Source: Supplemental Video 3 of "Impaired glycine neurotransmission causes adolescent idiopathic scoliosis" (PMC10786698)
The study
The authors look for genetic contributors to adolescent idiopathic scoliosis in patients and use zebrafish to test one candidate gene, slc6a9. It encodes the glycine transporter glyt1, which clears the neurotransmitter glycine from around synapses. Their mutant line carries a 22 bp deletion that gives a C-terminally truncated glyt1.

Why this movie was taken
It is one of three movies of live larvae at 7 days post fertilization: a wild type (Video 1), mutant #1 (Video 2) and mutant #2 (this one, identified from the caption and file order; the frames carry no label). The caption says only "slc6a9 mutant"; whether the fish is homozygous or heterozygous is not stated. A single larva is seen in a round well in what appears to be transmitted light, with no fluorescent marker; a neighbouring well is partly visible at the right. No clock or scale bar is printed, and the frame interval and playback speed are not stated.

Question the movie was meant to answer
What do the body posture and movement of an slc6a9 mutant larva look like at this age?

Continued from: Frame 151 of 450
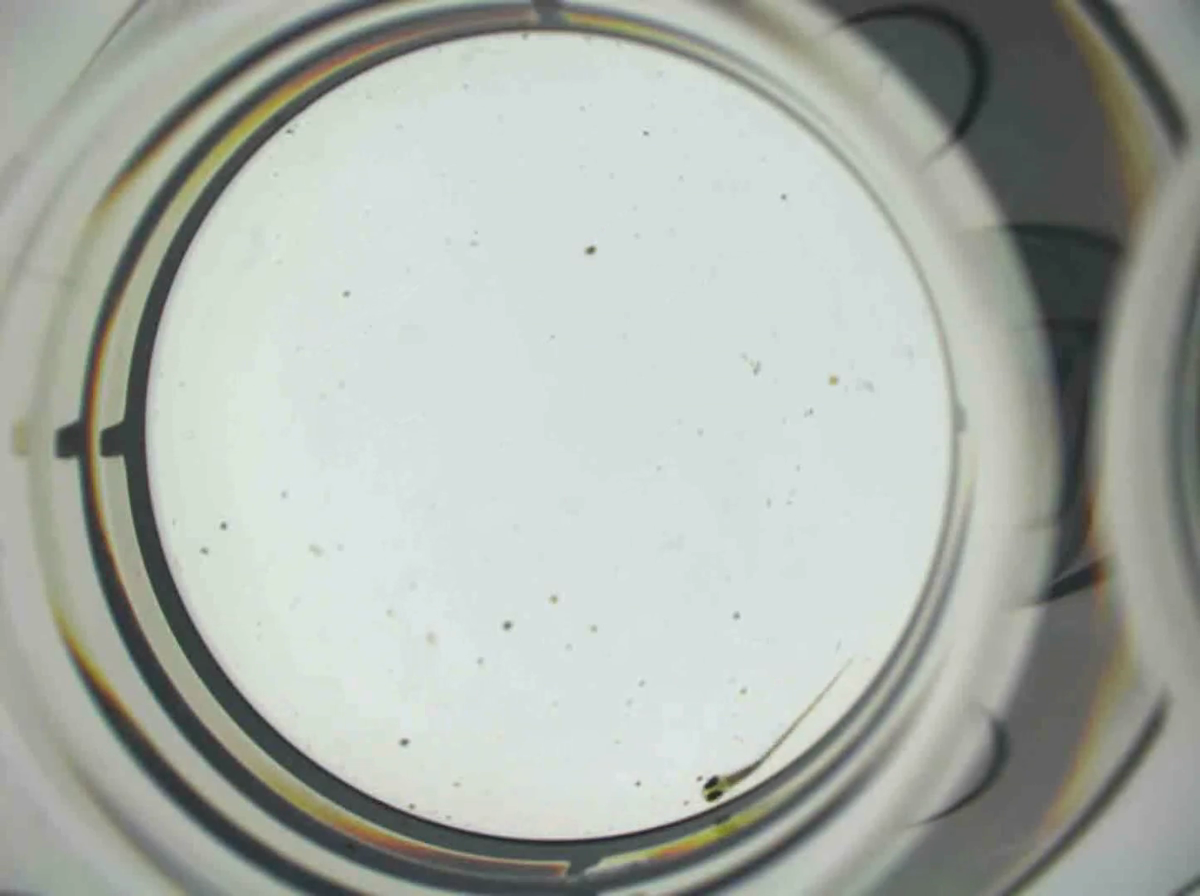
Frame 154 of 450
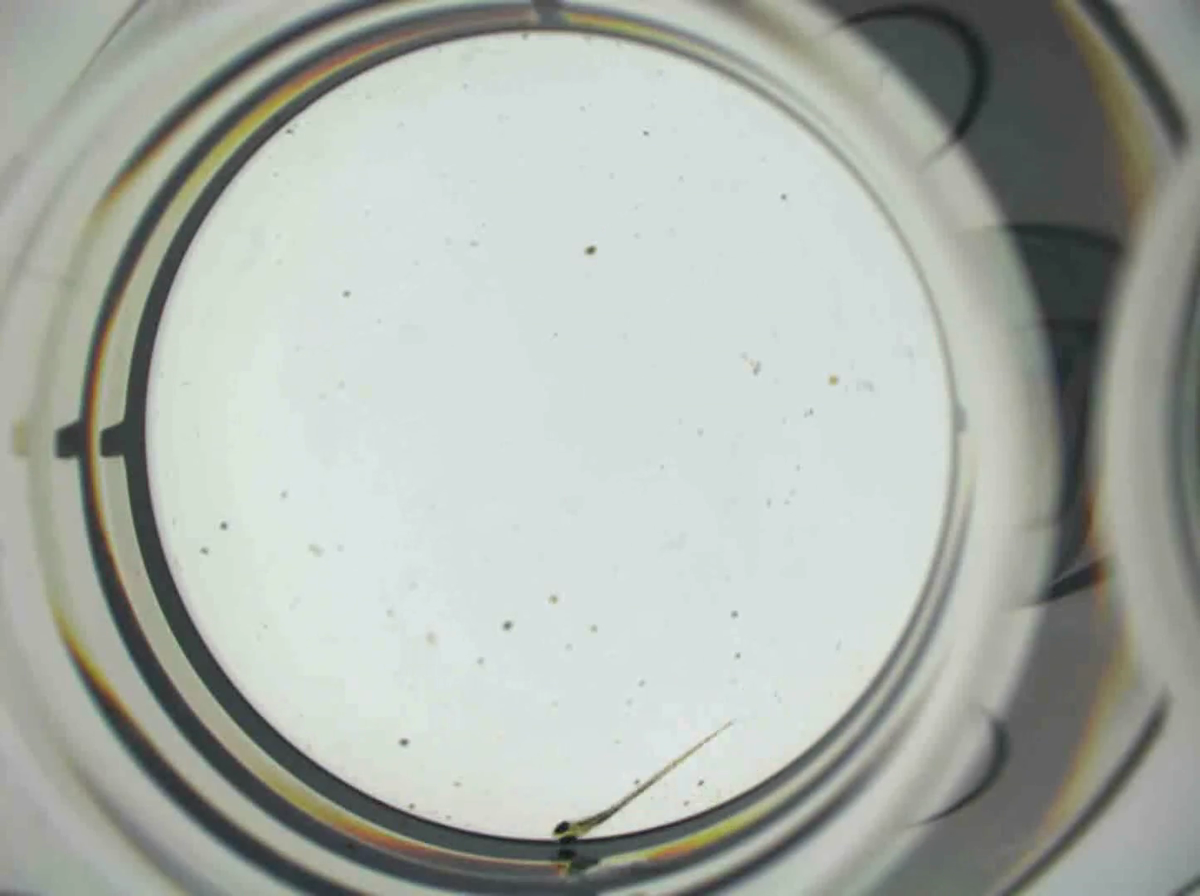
The larva starts a new bout, probably as hindbrain drive re-engages its spinal circuit, and stops again almost at once. It advances about four-fifths of a body length along the wall. The tail opens into a wide blurred fan, first swung away from the wall as the head tips toward it, then closer in line with the trunk, and it is sharp and straight at the end. Most of the sweep is in the tail while the front of the trunk stays narrow, as expected when a wave of axial contraction grows toward the tail. The fan suggests fast beating, but cannot show that the two sides alternate as crossed glycine inhibition would require.

A shallow bend behind the head returns, concave toward the well centre. The head now touches the wall, which could deflect it, so this does little to support a resting bias in muscle tone. The quick stop shows no lingering contraction of the tail.

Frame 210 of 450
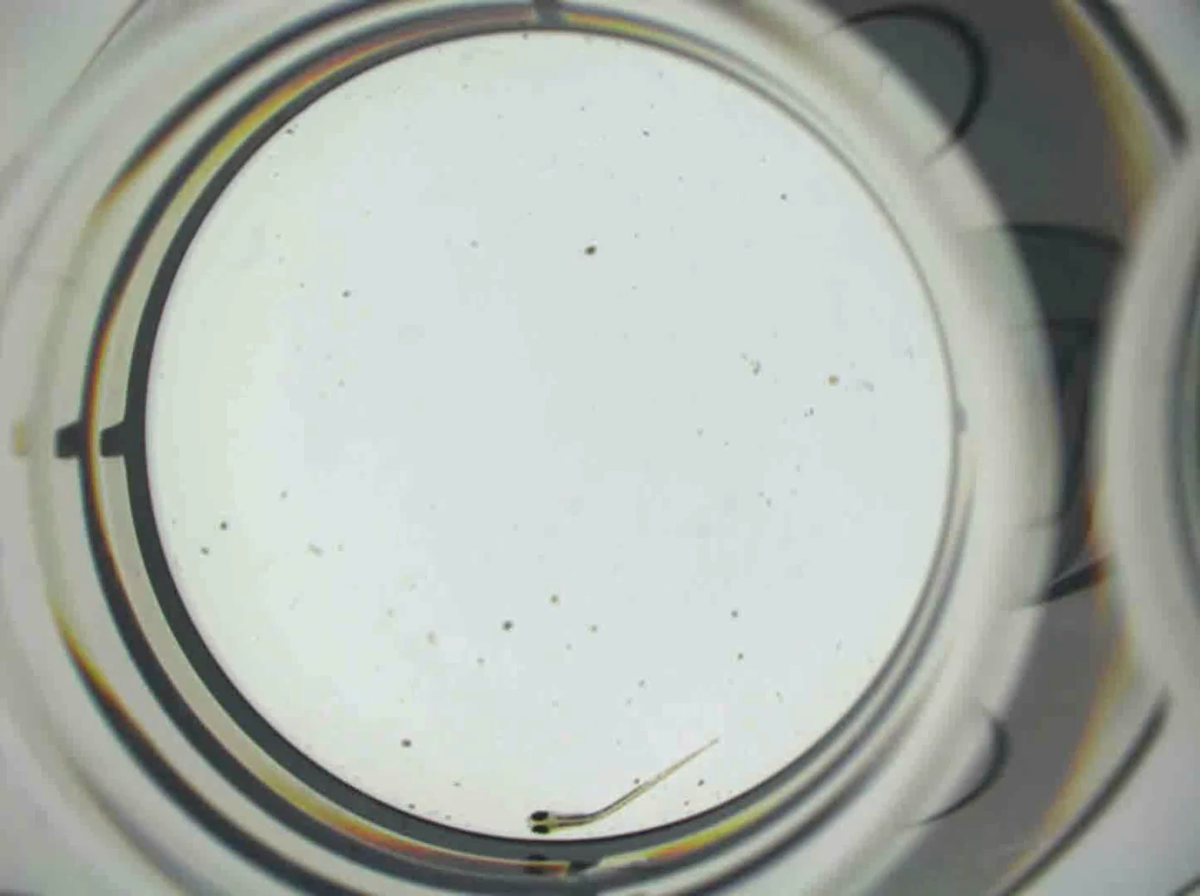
The larva makes no new swimming bout but slowly deepens the bend behind its head, so something other than swimming is shaping its posture. After a first stretch nearly straight, the head creeps forward about a tenth of a body length and turns toward the well centre, taking the bend from about 13 to 30 degrees; it then holds. The tail stays sharp and straight and shifts little. Such a gradual change suggests sustained contraction of anterior muscle on the concave side, perhaps by slow fibres, rather than the travelling wave that drives swimming.

The bend grows as the head comes clear of the wall, so head contact alone does not explain it. As it forms, the eyes and the two flanks of the trunk come into view evenly, as if the larva rolls back to upright. That fits a known reflex in which tilted larvae right themselves without swimming, by a slight bend near the swim bladder involving slow-type hypaxial muscle [PMC10006170]. A resting bias from uneven glycine inhibition remains possible.

Late in the rest both eyes rotate together by about ten degrees while the body is still, probably a conjugate saccade, so brainstem eye circuits are active while swimming is quiet.

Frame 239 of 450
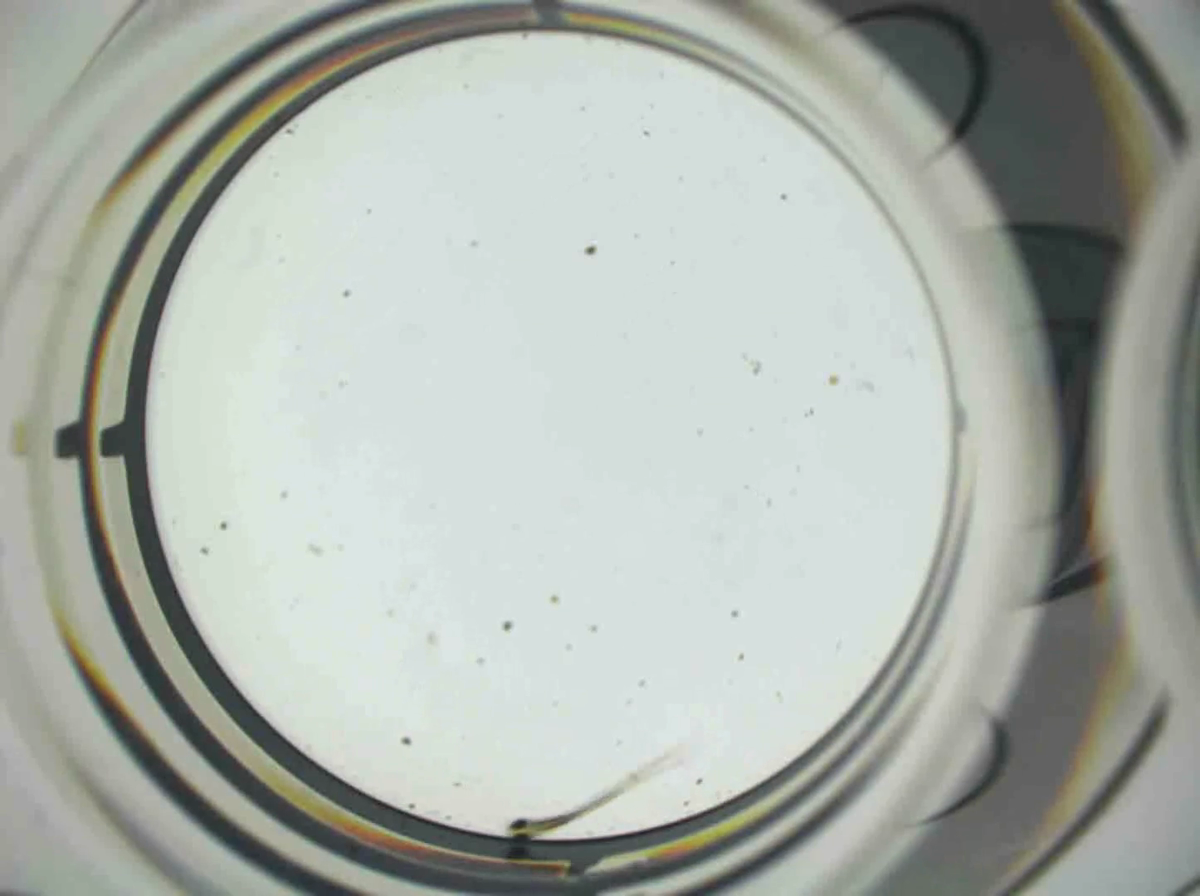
The larva holds its bend through a long rest, then begins to ease it as a new bout starts. For most of the interval the head, bend and tail stay fixed and sharp. The earlier deepening has therefore reached a plateau, with neither further contraction nor clear relaxation. Slow axial muscle on the concave side could be holding this posture, perhaps as a vestibular correction, although support from the wall or floor could hold it too.

Just before the bout both eyes rotate together by about ten degrees, away from the concave side, while the body is still at rest. The head then turns the same way, toward the wall, the tail tip flicks, and the tail blurs as the head advances about a tenth of a body length. In other work conjugate saccades usually match the direction of turns [PMC7618497], so this is probably a coordinated gaze shift.

The bend eases but does not vanish. Swim drive has probably recruited muscle on the formerly convex side while crossed glycine inhibition quiets the other, so what held the bend is not inhibition too strong to overcome. A reversible resting bias remains possible, but left-right alternation is still unresolved.

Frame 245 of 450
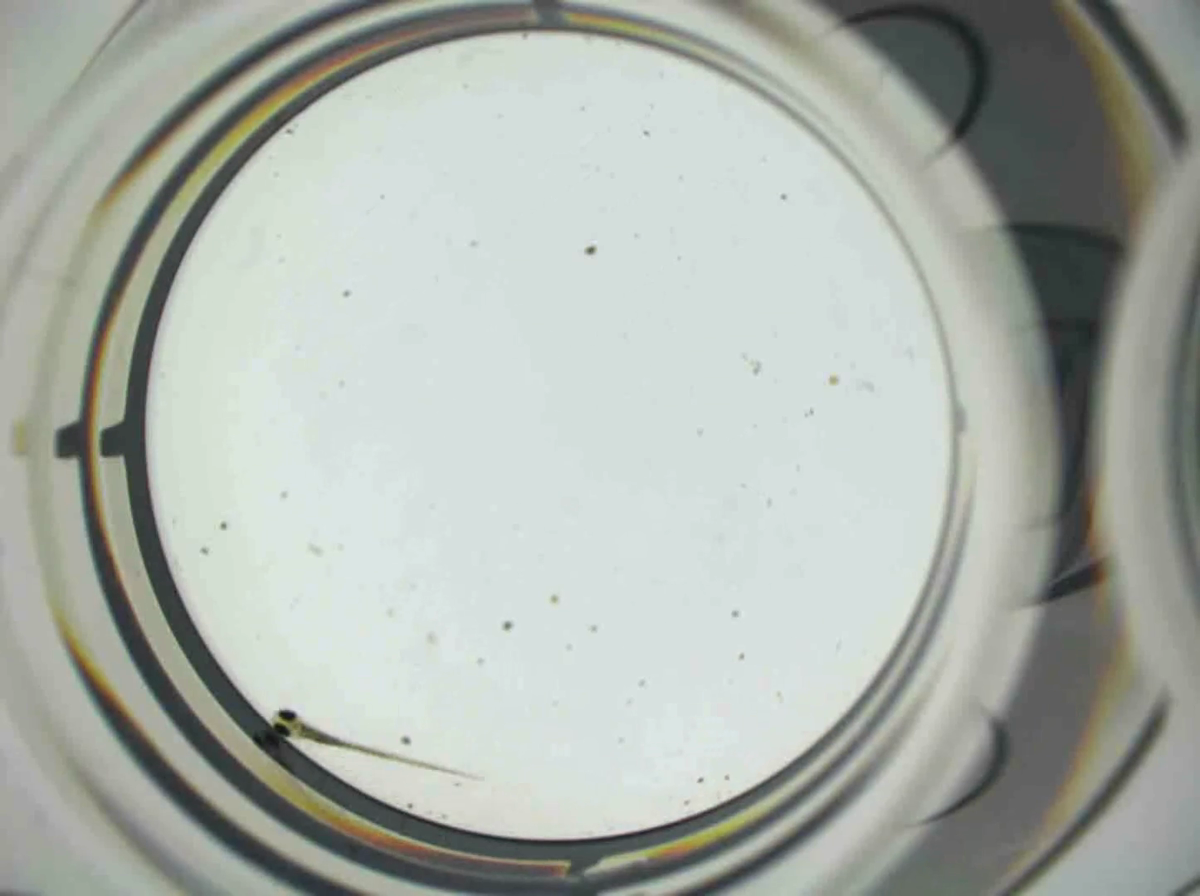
The larva swims out of its long rest in a bout, pauses, then fires a second weaker one, so the swim circuit recovers at once after the held bend. It covers about one body length along the wall, holds still briefly, then gains another quarter length, its heading turning with the wall. During the first run the tail blurs into a fan with a fainter middle and denser edges, opening on both sides of the trunk line. Such edges suggest the tail slowed and reversed at each extreme, so both sides of the axial muscle probably contracted. That modestly supports left-right alternation through crossed glycine inhibition, but individual beats remain unresolved.

In both pauses the body is sharp and almost straight, with the eyes side by side as in an upright larva, although the head lies against the wall. Neither head contact nor a resting bias in muscle tone therefore produces a bend every time. Contraction switches off cleanly here, with no sign of lingering one-sided tone.

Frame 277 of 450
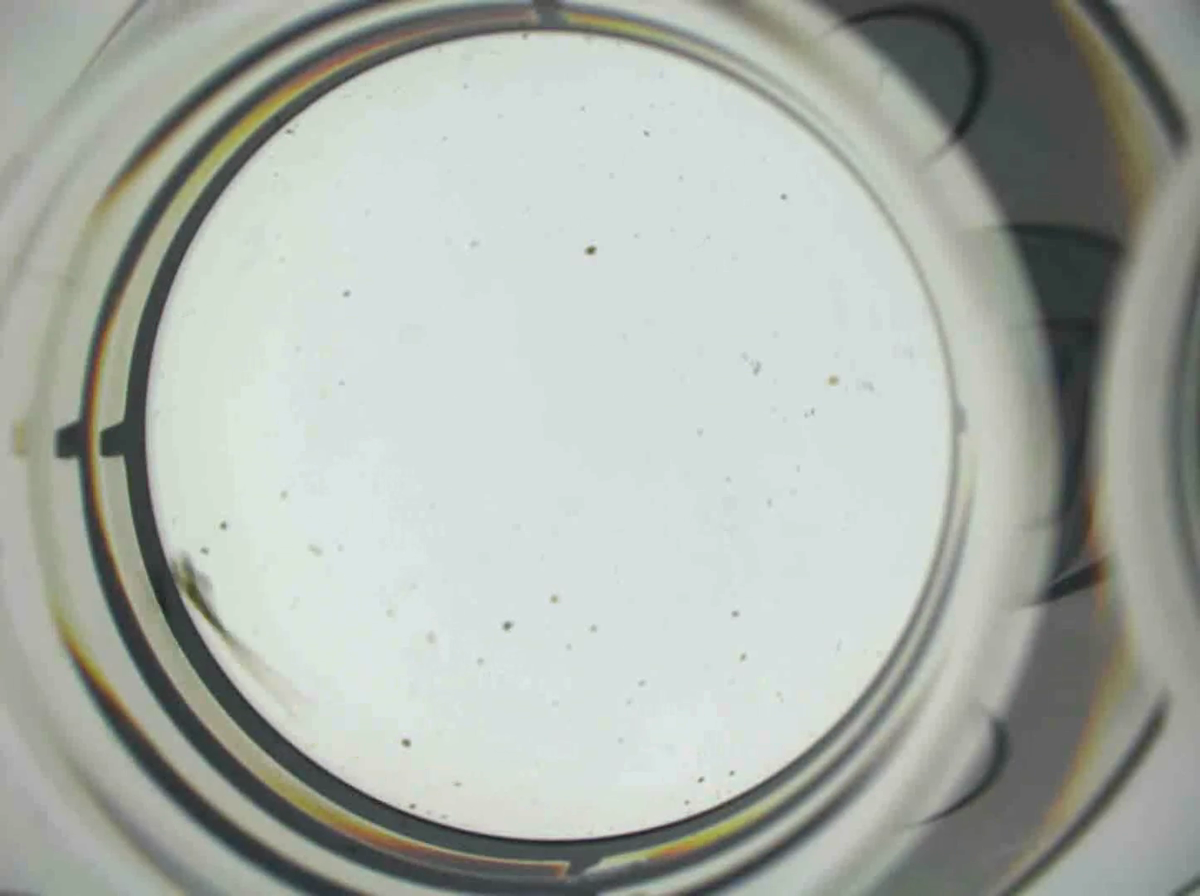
The larva rests, slowly bends behind the head, then swims, repeating the sequence of its earlier long pause. It first stays sharp, fixed and nearly straight. Later in the rest the head eases off the wall and turns slightly toward the well centre, clearing the wall-side eye, while the tail keeps its place. Slow muscle on the concave side, or small fin strokes, could turn the head this gradually without engaging the swim rhythm. This qualifies my last note: the clean stop did not last as a straight rest.

The recurrence makes chance drift less likely. The bend is again on the same body side. In the most recent rests the wall has lain on the other side, so a push off it could contribute, but the first long bend was concave toward the wall and does not fit that. A vestibular righting response fits as well as a resting bias from uneven glycine inhibition.

The larva then advances about seven-tenths of a body length along the wall, tail blurred. The anterior curve persists into the first strokes, clear of the wall, and nearly straightens by the end, so swim drive again overrides the bend.

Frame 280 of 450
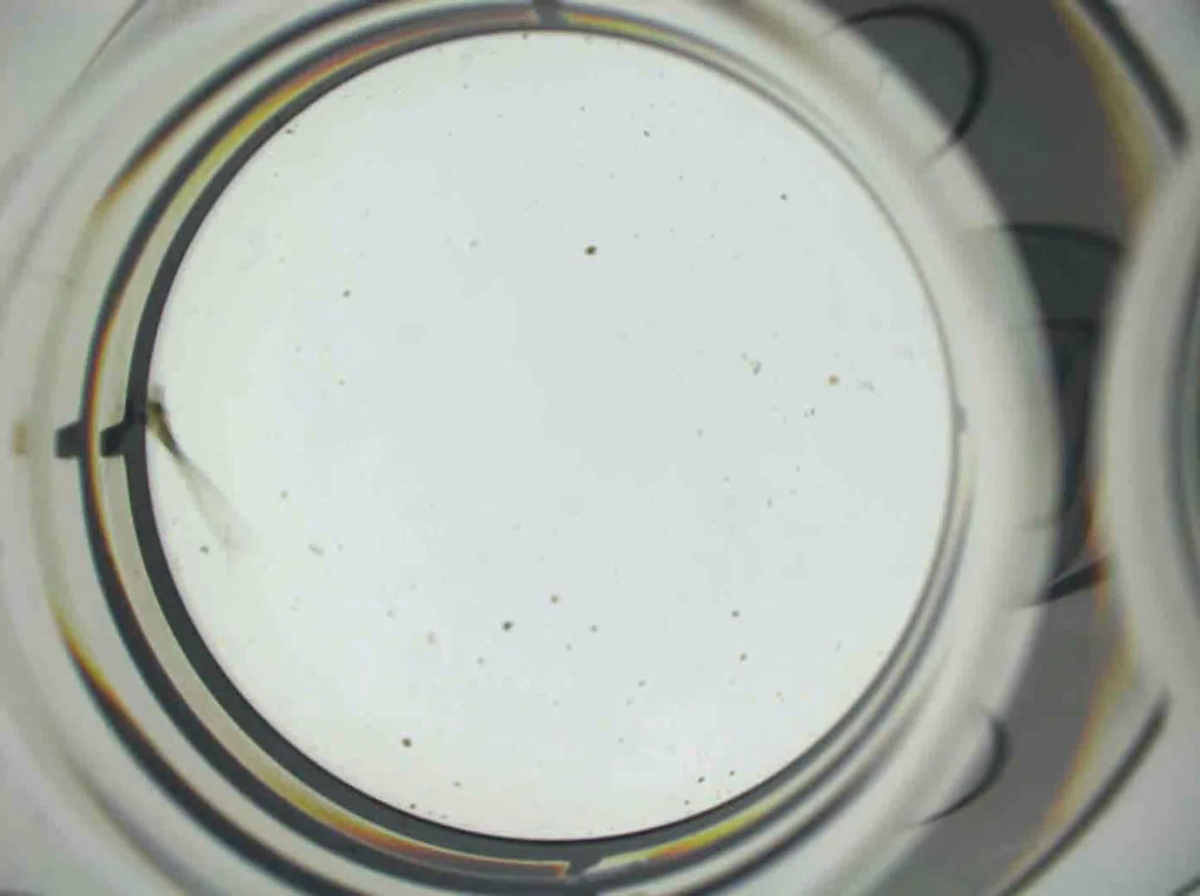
The larva keeps travelling through two closely spaced swims, so its hindbrain and spinal circuits can stop and quickly re-engage propulsion without the long rest and slow bend seen before. It gains about four-fifths of a body length along the wall: the first swim fans the tail widely while the front of the trunk stays narrow, the body then sharpens in a momentary hold or glide, and the tail blurs again as the head turns into the wall. Axial contraction is thus strongest toward the tail, although alternation between the sides is still unresolved.

In the lull both eyes lie side by side and clear of the wall, fitting an upright posture, and the tail is nearly straight. A mild bend behind the head remains, concave toward the well centre. Head contact cannot be holding it at that instant, but it follows the curve of the well and comes amid swimming, so ordinary steering explains it as well as a resting bias from uneven glycine inhibition.

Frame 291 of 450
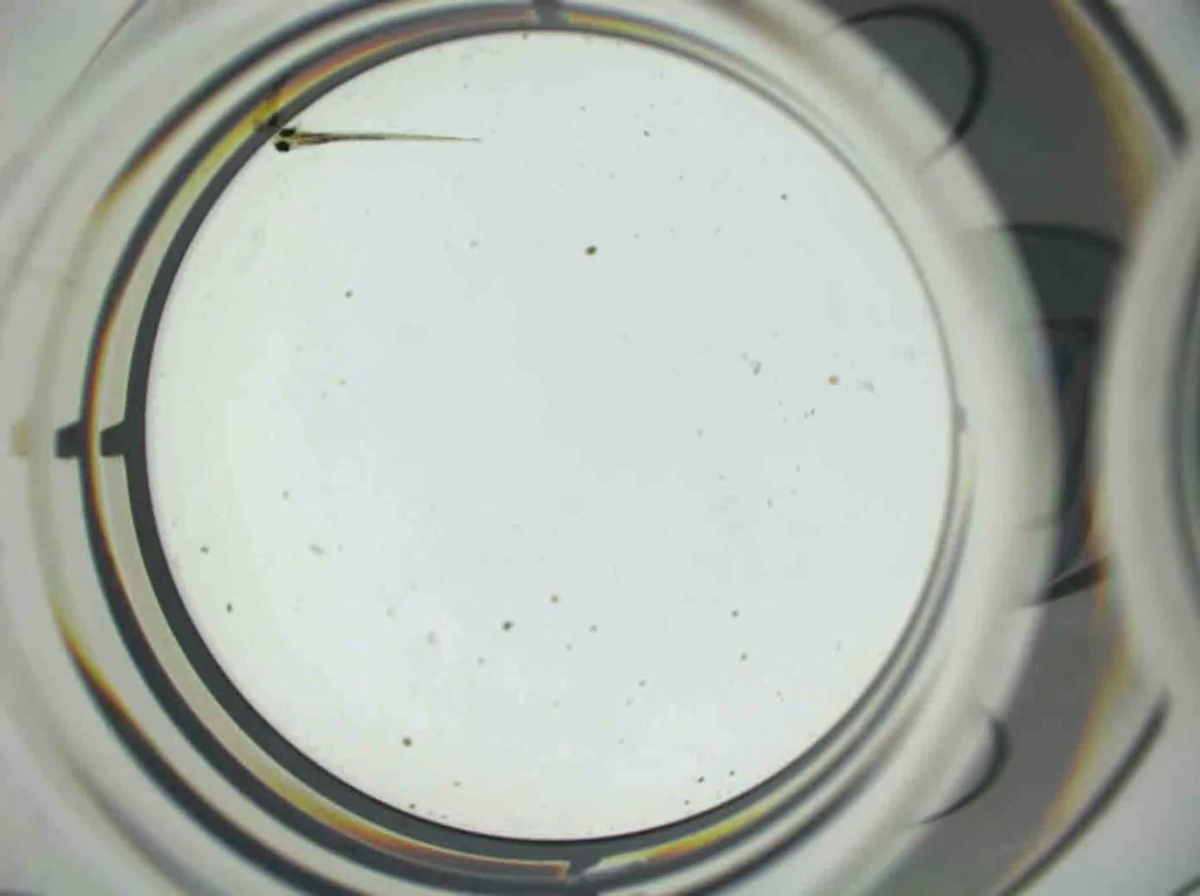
The larva makes a longer run and then reverses its direction around the well for a second time, so its hindbrain and spinal circuits can combine propulsion with a large turn. It covers about two body lengths along the wall, its tail blurring and then sharpening between advances, and stops almost straight. It then turns toward the wall by roughly a right angle, and a little more as it swims back along the wall with its tail blurred, ending straight with its eyes side by side. The turn probably needs stronger axial contraction on the side opposite to the resting bend, with crossed glycine inhibition quieting the other, but its initial bend is not caught, and the wall may have helped deflect the head.

Both sides of the body can therefore probably produce a large turn, since the earlier reversal turned the other way. The rapid straightening afterward shows no lingering one-sided tone. The wall again lies on the side it did during the first long rest, which sets up a useful test: if a resting bend still forms on the same body side, a muscle or inhibitory bias gains support; if it switches sides, the wall is the likelier cause.

